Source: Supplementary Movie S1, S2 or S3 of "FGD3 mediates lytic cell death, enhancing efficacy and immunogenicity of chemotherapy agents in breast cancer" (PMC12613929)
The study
The authors treat human breast cancer cells with ErSO, a preclinical anticancer compound, and other drugs. They compare normal cells with cells that overexpress FGD3 or lack it, to test what FGD3 does in the response.

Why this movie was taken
It is one of three matching calcium recordings, of MCF-7 cells (S1), MCF-7 overexpressing FGD3 (S2) and MCF-7 with FGD3 knocked out (S3). The file does not say which of the three this is. Cells were loaded with the calcium dye Fluo-4 AM (2.5 µM, 1 hour; green, brighter when calcium inside the cell rises), treated with 10 µM ErSO and immediately placed in a small incubator for live imaging. Single panel, green channel only. The printed clock (h:min:s) runs from about 11 s to 5 min 1 s, with frames roughly 10 s apart. Scale bar 65.8 µm.

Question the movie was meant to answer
Does calcium inside the cells change after ErSO is added, and if so when and in which cells?

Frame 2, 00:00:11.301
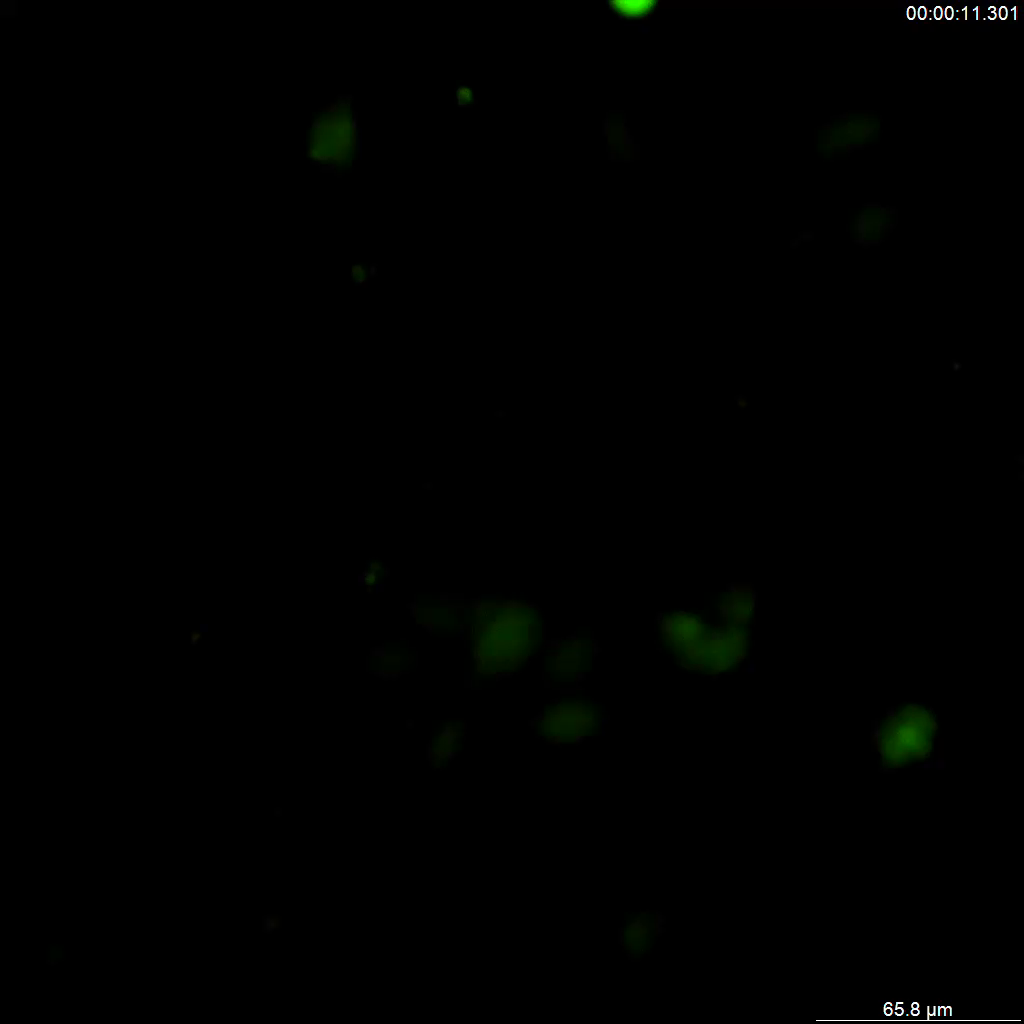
These are MCF-7 breast cancer cells, estrogen receptor-positive, and they normally hold cytosolic calcium near 100 nM, far below the levels in the endoplasmic reticulum and the medium. Pumps (SERCA into the reticulum, PMCA out of the cell) maintain that gradient, so opening IP3 receptors can raise cytosolic calcium within seconds. In other work on estrogen and BHPI, an earlier compound with this action, estrogen receptor α activates PLCγ, producing IP3 and draining the reticulum (PMC6013567). ErSO and its relatives hyperactivate the same anticipatory unfolded protein response, and the calcium-activated sodium channel TRPM4 is needed for their killing (PMC11869136). The experiment asks whether that calcium rise occurs here, and how FGD3 level alters it; this cell line's FGD3 status is not given.

The first responders are probably already raising calcium. Between the first frame at 1 s and 11 s, Fluo-4 about doubles in the brightest cell of a loose cluster, in the curved group beside it and in an angular single cell. Most other cells are still dim or undetectable, and the image floor is black, so cells at rest may be hidden. A rounded cell beyond the cluster is moderately bright and gains little. One cell cut off by the field edge is saturated; it may have high calcium, or be damaged or heavily dye-loaded, since Fluo-4 is not ratiometric. The drug is already present, so there is no true untreated baseline; each cell must be compared with itself.

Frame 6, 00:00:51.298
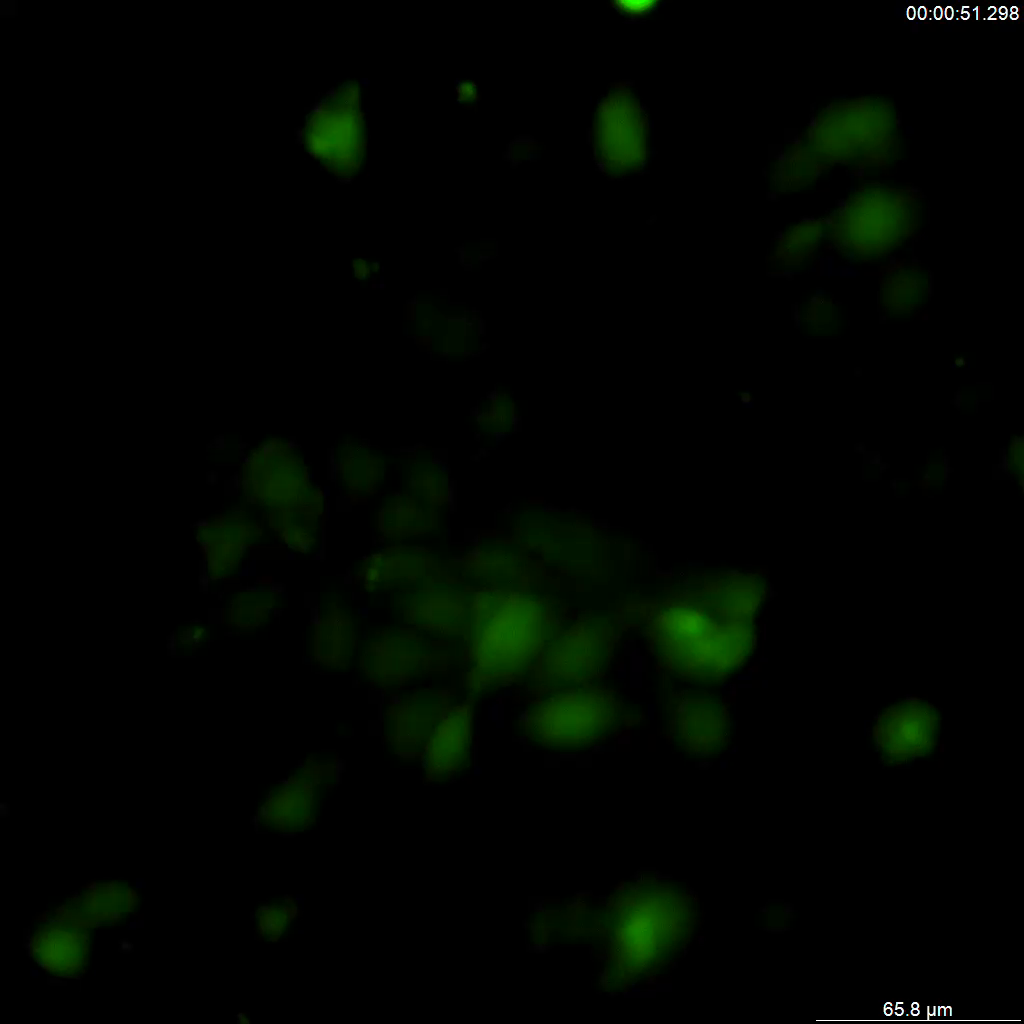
Calcium is now rising in the cytosol of a growing number of cells, within a minute of imaging. Cell positions with detectable Fluo-4 roughly triple between 11 and 51 s, and the brightest core cell gains about 2.5-fold, so the sparse cluster proves to be part of a larger island. Timing and size differ between cells: the island's core is already climbing by 21 s, a group on its flank appears mainly between 21 and 31 s, and the elongated cell near the bright edge cell gains most after 31 s. No wavefront crosses the island, so each cell probably responds on its own, according to its receptor, PLCγ and store content.

Most responders ramp steadily, which fits IP3 receptors releasing calcium faster than SERCA and PMCA clear it, though Fluo-4 cannot separate release from entry. One flank cell behaves differently: it jumps from nearly invisible to clearly bright within one 10 s step, peaks at about 41 s and is already a little lower at 51 s, as a brief burst of store release would look. The isolated rounded cell gains only about a fifth and levels off, which argues against a field-wide brightness drift; it may respond weakly or be already compromised. Cells look larger mainly because their dim margins become detectable, so this is not evidence of swelling.

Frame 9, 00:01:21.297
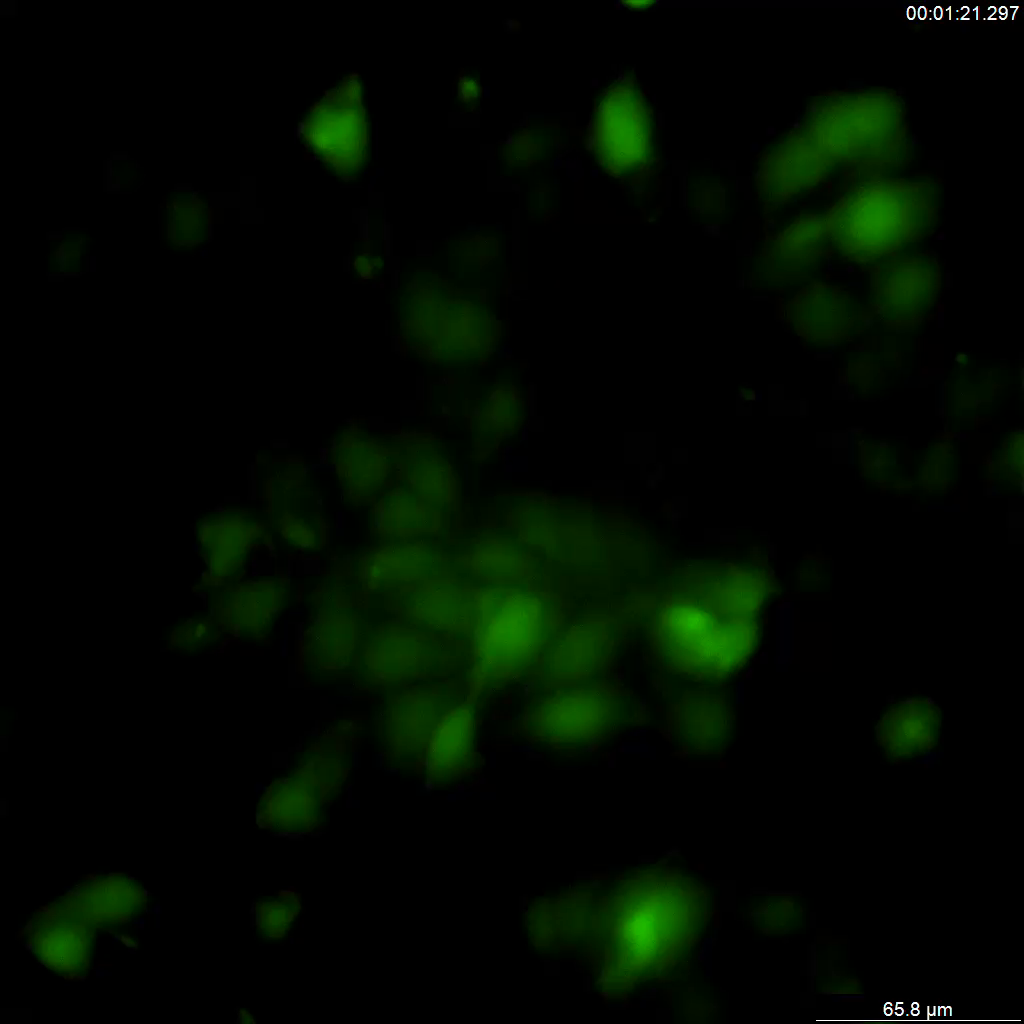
Calcium keeps rising in the first responders while the response spreads to more cells. The island's brightest core cell gains roughly another third in Fluo-4 between 51 and 81 s and several of its neighbours gain two-thirds or more, so release still outpaces removal by SERCA and PMCA; only an occasional cell, such as one just below the bright flank group, has levelled off. A separate group away from the island climbs faster still, its brightest member nearly doubling and its dimmer members following, and a pair above the island comes up about fourfold. Many faint cells also cross the detection limit. Because these latecomers are scattered, they again suggest differing thresholds or delays in each cell rather than a wave.

Two cells show abrupt behaviour instead. The flank cell that flared early loses more than half its signal, while its body stays faintly visible; rapid calcium clearance after a burst of release would do this, and so would dye loss. A small isolated cell lights up within one 10 s step, between 61 and 71 s, and is still bright at 81 s. The isolated rounded cell slips by about a tenth.

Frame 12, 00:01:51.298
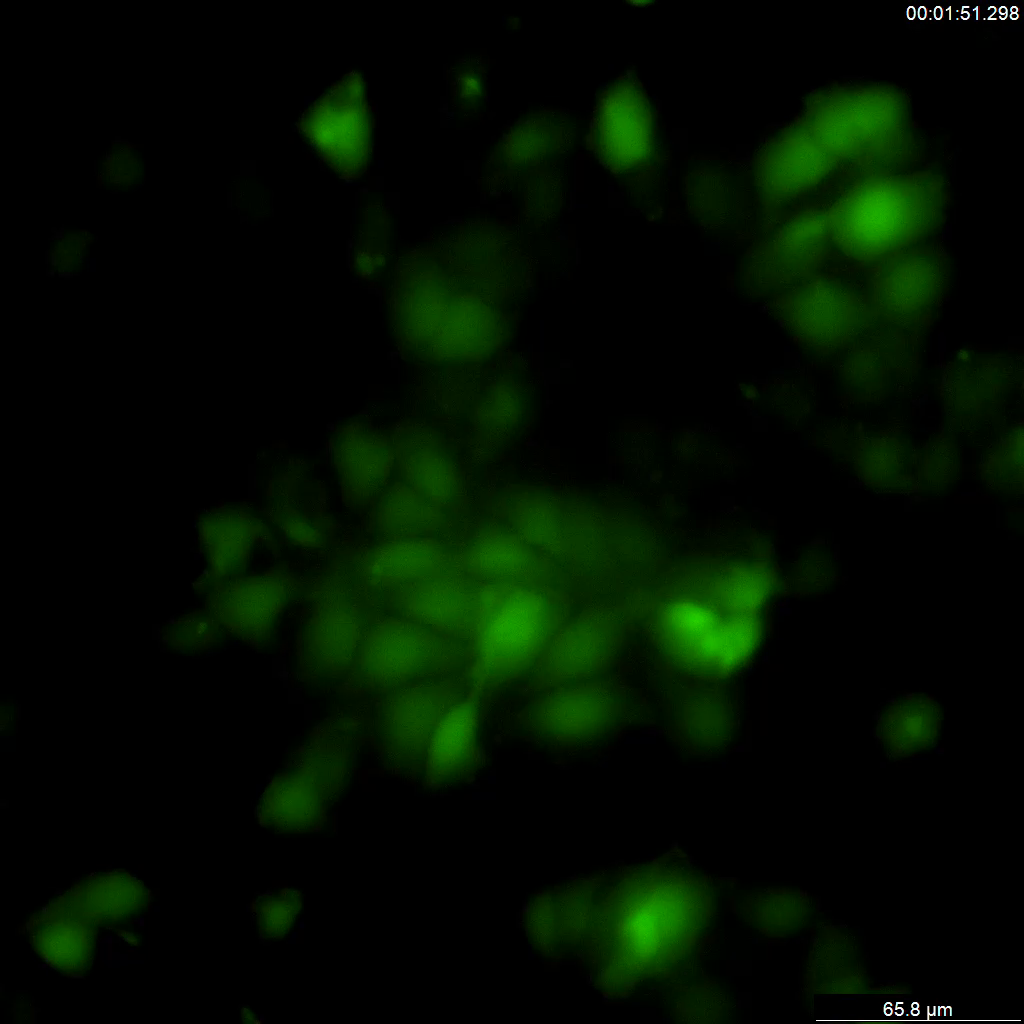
Cytosolic calcium is still climbing in most of the field, and nearly two minutes into the recording almost no cell shows recovery. The pair above the island and the dimmer members of the separate group gain most in proportion, many by half or more, while faint cells around them continue to emerge. The island's core has not levelled either: its brightest cell gains about a quarter in Fluo-4 and its neighbours roughly half, so the core evens up. A few early responders do level off, including the angular single cell and both members of a distant pair. Sustained elevation probably means that IP3 receptors stay open, perhaps joined by store-operated entry as the reticulum empties, so supply still outpaces SERCA and PMCA; the dye cannot show which source dominates.

One small isolated cell departs sharply from this. Having lit up abruptly at 1:11, it falls to about a quarter of its signal by 1:31 and is undetectable by 1:41. A brief calcium spike that is quickly cleared fits that course; membrane rupture spilling the dye or detachment could also end the signal, and neither is proven. The flank cell that flared early stays dim but keeps its outline. The isolated rounded cell is back near its 11 s level. Widespread lysis is not visible.

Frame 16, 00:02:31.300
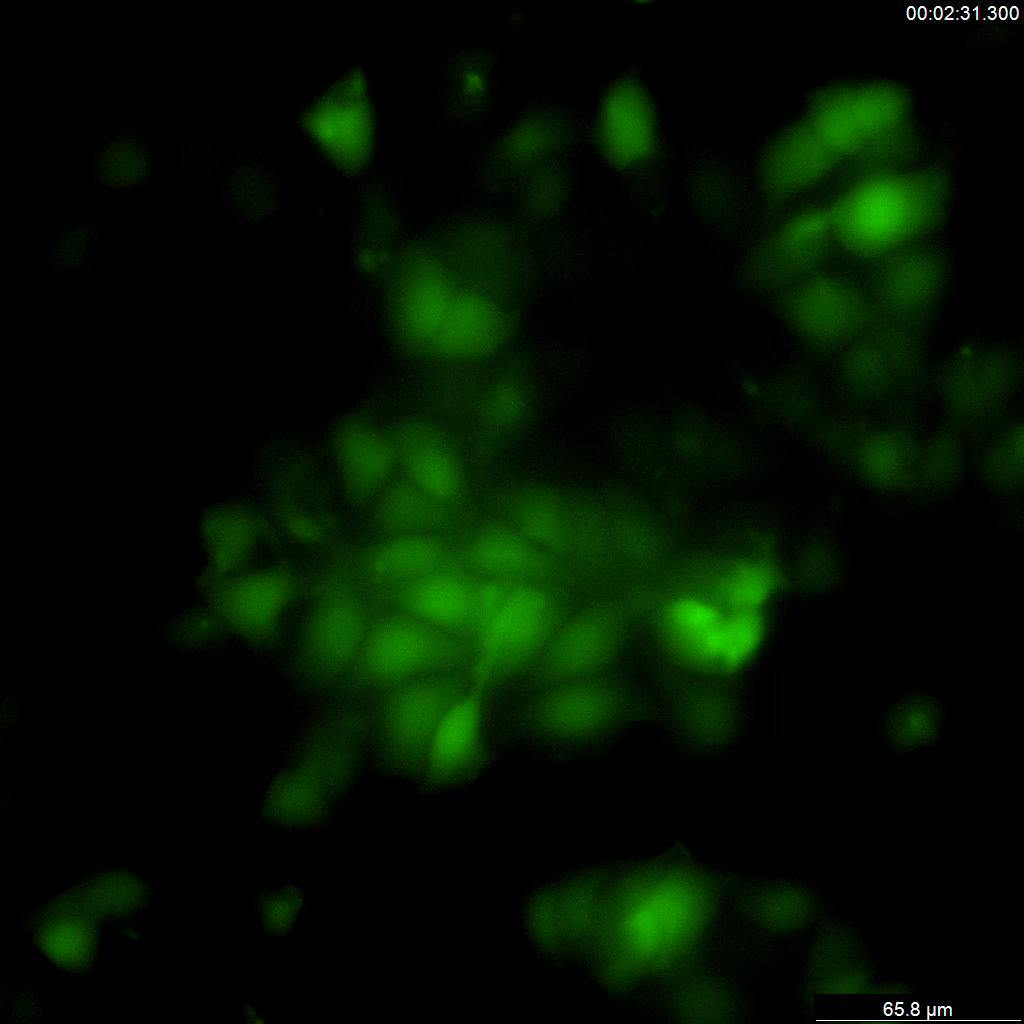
The response reaches its peak across the field at about this time, two and a half minutes in, but different groups arrive there at different times. The island's core is still catching up with its earliest member: one core cell's Fluo-4 climbs in every frame from 1:51 until it matches its bright neighbour, which crests near 2:11 and slips slightly. Touching cells on such different courses again favour cell-by-cell control of release and clearance over a signal shared through junctions. The pair above the island also gains another 40–60%. Recruitment is nearly complete, with only a few very faint cells still emerging.

Most brighter members of the separate group instead crest at about 2:01–2:11 and have begun to fall by 2:31, one of them by a quarter, while a dimmer member below them still rises. Calcium removal has probably overtaken a weakening store release there; bleaching is a less complete explanation because neighbouring cells still gain. One member of a distant pair loses about a third of its signal while its partner holds, and the isolated rounded cell now sits clearly below its starting signal; either could be calcium clearance or dye loss. Most cells stay elevated without oscillating, and keep their outlines and dye, showing no widespread lysis or clear swelling yet.

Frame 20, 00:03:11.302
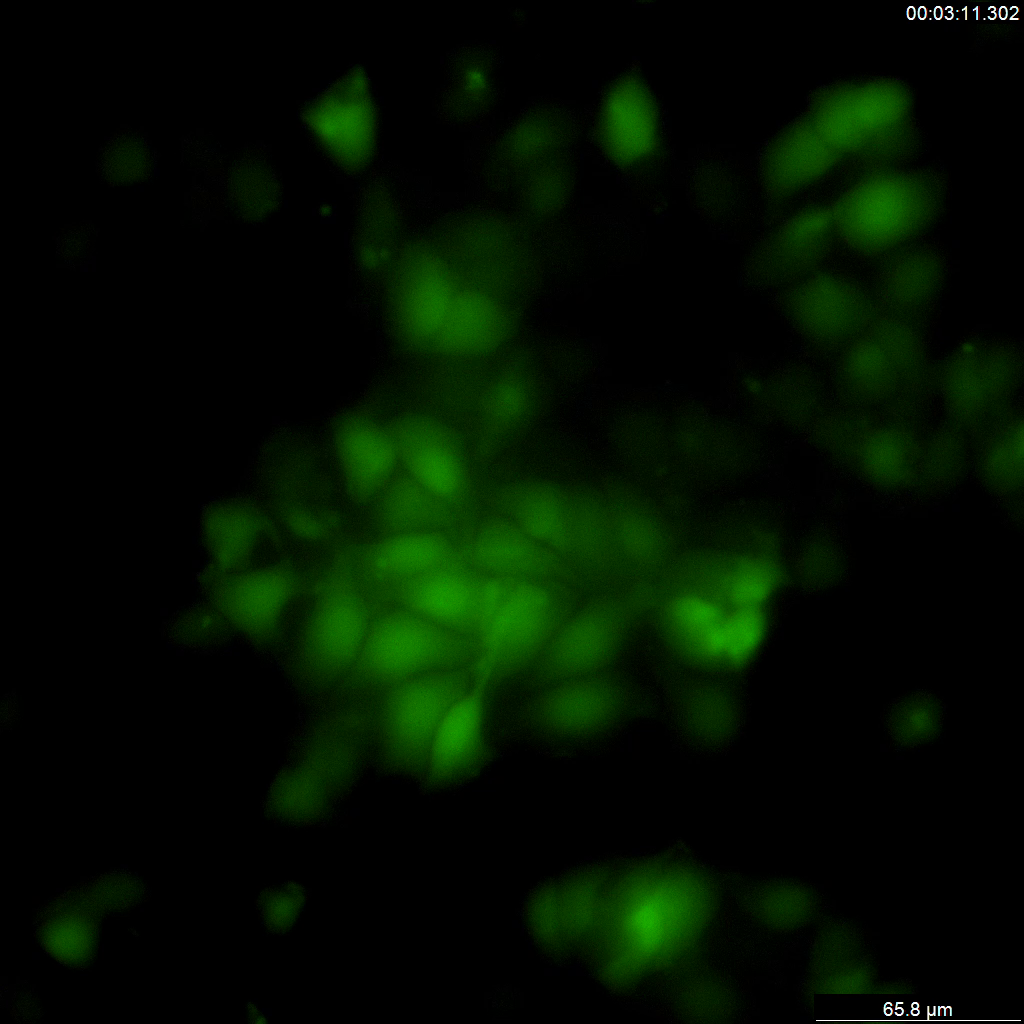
Cytosolic calcium is probably falling across much of the field, fastest in the separate group, while slower cells in the island still gain. The separate group's brightest member loses about 40% of its Fluo-4 signal from 2:31 to 3:11 and most cells beside it also dim, only its lower, later members holding. The intensely bright cells at the island's flank fall by roughly 20–35%, and the brightest core cell by about 15%. Meanwhile several neighbours in the island, including cells on its upper side and lower margin, brighten by 10–20%, so differences between cells shrink. If the fall is real, the likely cause is that a draining reticulum supplies less calcium while PMCA, and any SERCA reuptake, continue clearing it. Bleaching or slow dye loss could also lower the brightest signals, though cells rising beside them argue against uniform fading alone.

The pair above the island crests at about 2:41 and has just begun to ease. The fading cell of the distant pair loses a further half and its partner now dims too. Most cells remain elevated, with no synchronized recovery, clear swelling or widespread dye loss.

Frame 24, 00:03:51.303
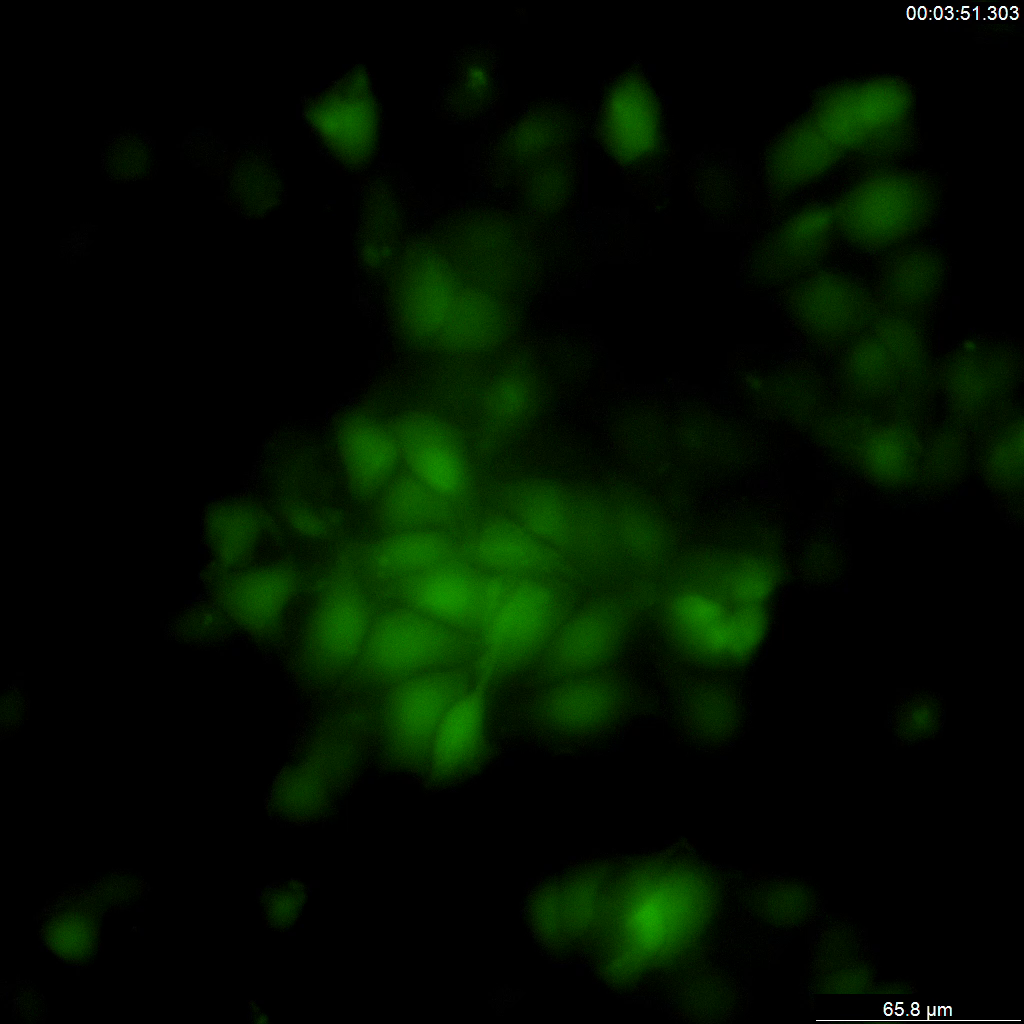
Cytosolic calcium is probably still easing down in many responders, while much of the island's core stays elevated. The pair above the island loses about a fifth of its Fluo-4 signal between 3:11 and 3:51, in small steps. The intense flank cells and the brightest cell of the separate group continue their decline, each more slowly by the end. Several faint isolated cells also dim, one of them disappearing, and almost no new responder appears, so recruitment seems to have ended; one very faint cell at the field edge brightens briefly.

Core cells mostly hold or lose about a tenth, one on the core's upper side brightens slightly, and the brightest cell in the cluster below the island keeps its signal. Probably release has weakened as stores drain, letting PMCA and SERCA gain ground at different rates, with continued leak or entry sustaining some cells. Because the decline is now broad and shallow, bleaching or dye loss becomes a stronger alternative than before; the uneven losses argue only partly against it. Fine detail in the core stays equally sharp, so defocus across the whole field is unlikely. Outlines stay intact, with no clear swelling or dye-releasing rupture.

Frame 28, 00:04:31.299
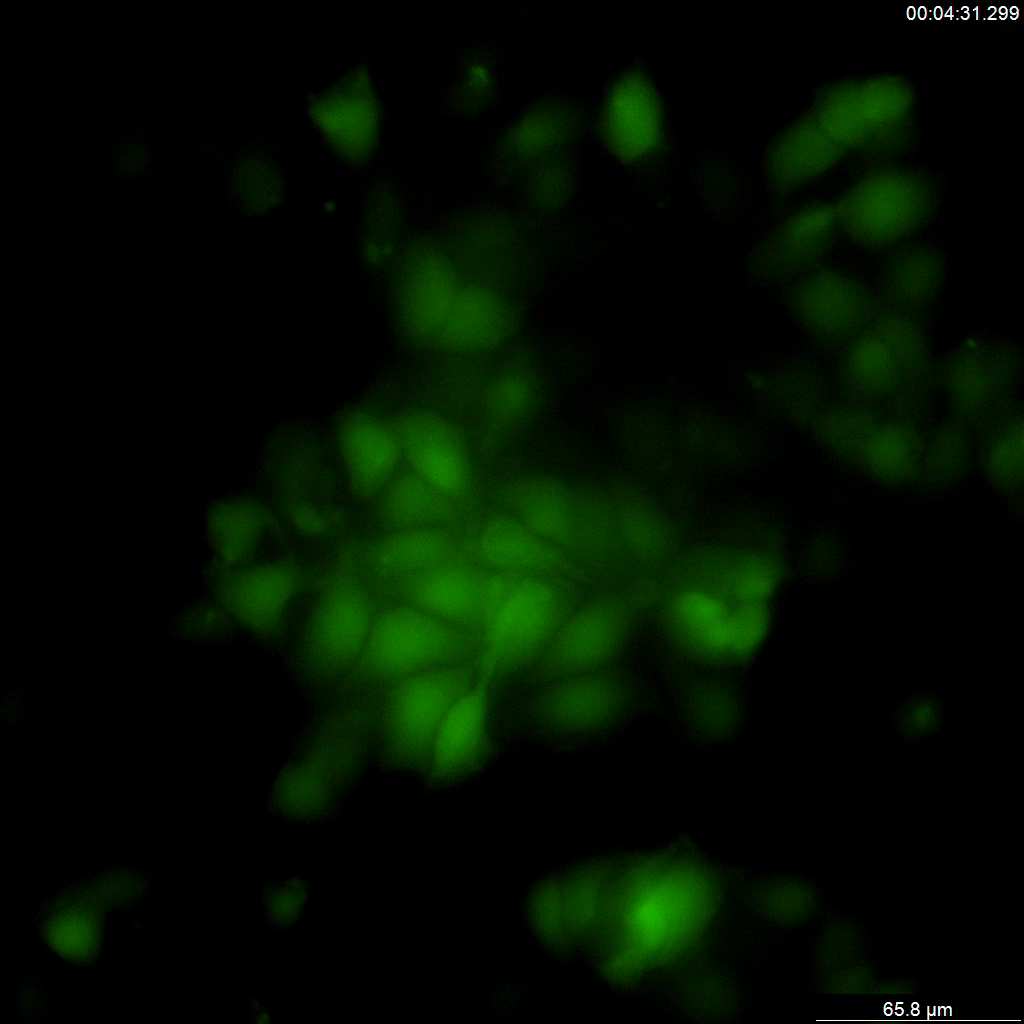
Cytosolic calcium remains elevated in most responders, and the broad decline stops at about 4:00. Fluo-4 in the island's brightest core cell, the intense flank cells and the brighter cells of the separate group changes little by 4:31. Several cells even rise again: a faint cell above the island regains about half its signal between its low near 3:40 and 4:21, the surviving member of the distant pair recovers by about a quarter, and the bright cell of the lower cluster and its neighbours climb by 10–35%. Renewed calcium entry or a second phase of release could produce this, since bleaching and simple dye loss cannot raise a signal; a slight height change could add to it. Elsewhere the persistence probably means that weakened store release, perhaps with store-operated entry, nearly balances removal by PMCA and SERCA.

Other cells still lose ground. One faint isolated cell falls by about half, a faint cell at the field edge that had just brightened fades again, the angular single cell keeps declining, and the cell behind the pair above the island dims a little. They may be clearing calcium sooner than their neighbours, or losing dye. The upturns are not synchronized across the field; no clear swelling is visible, and most cells keep their dye and outlines.

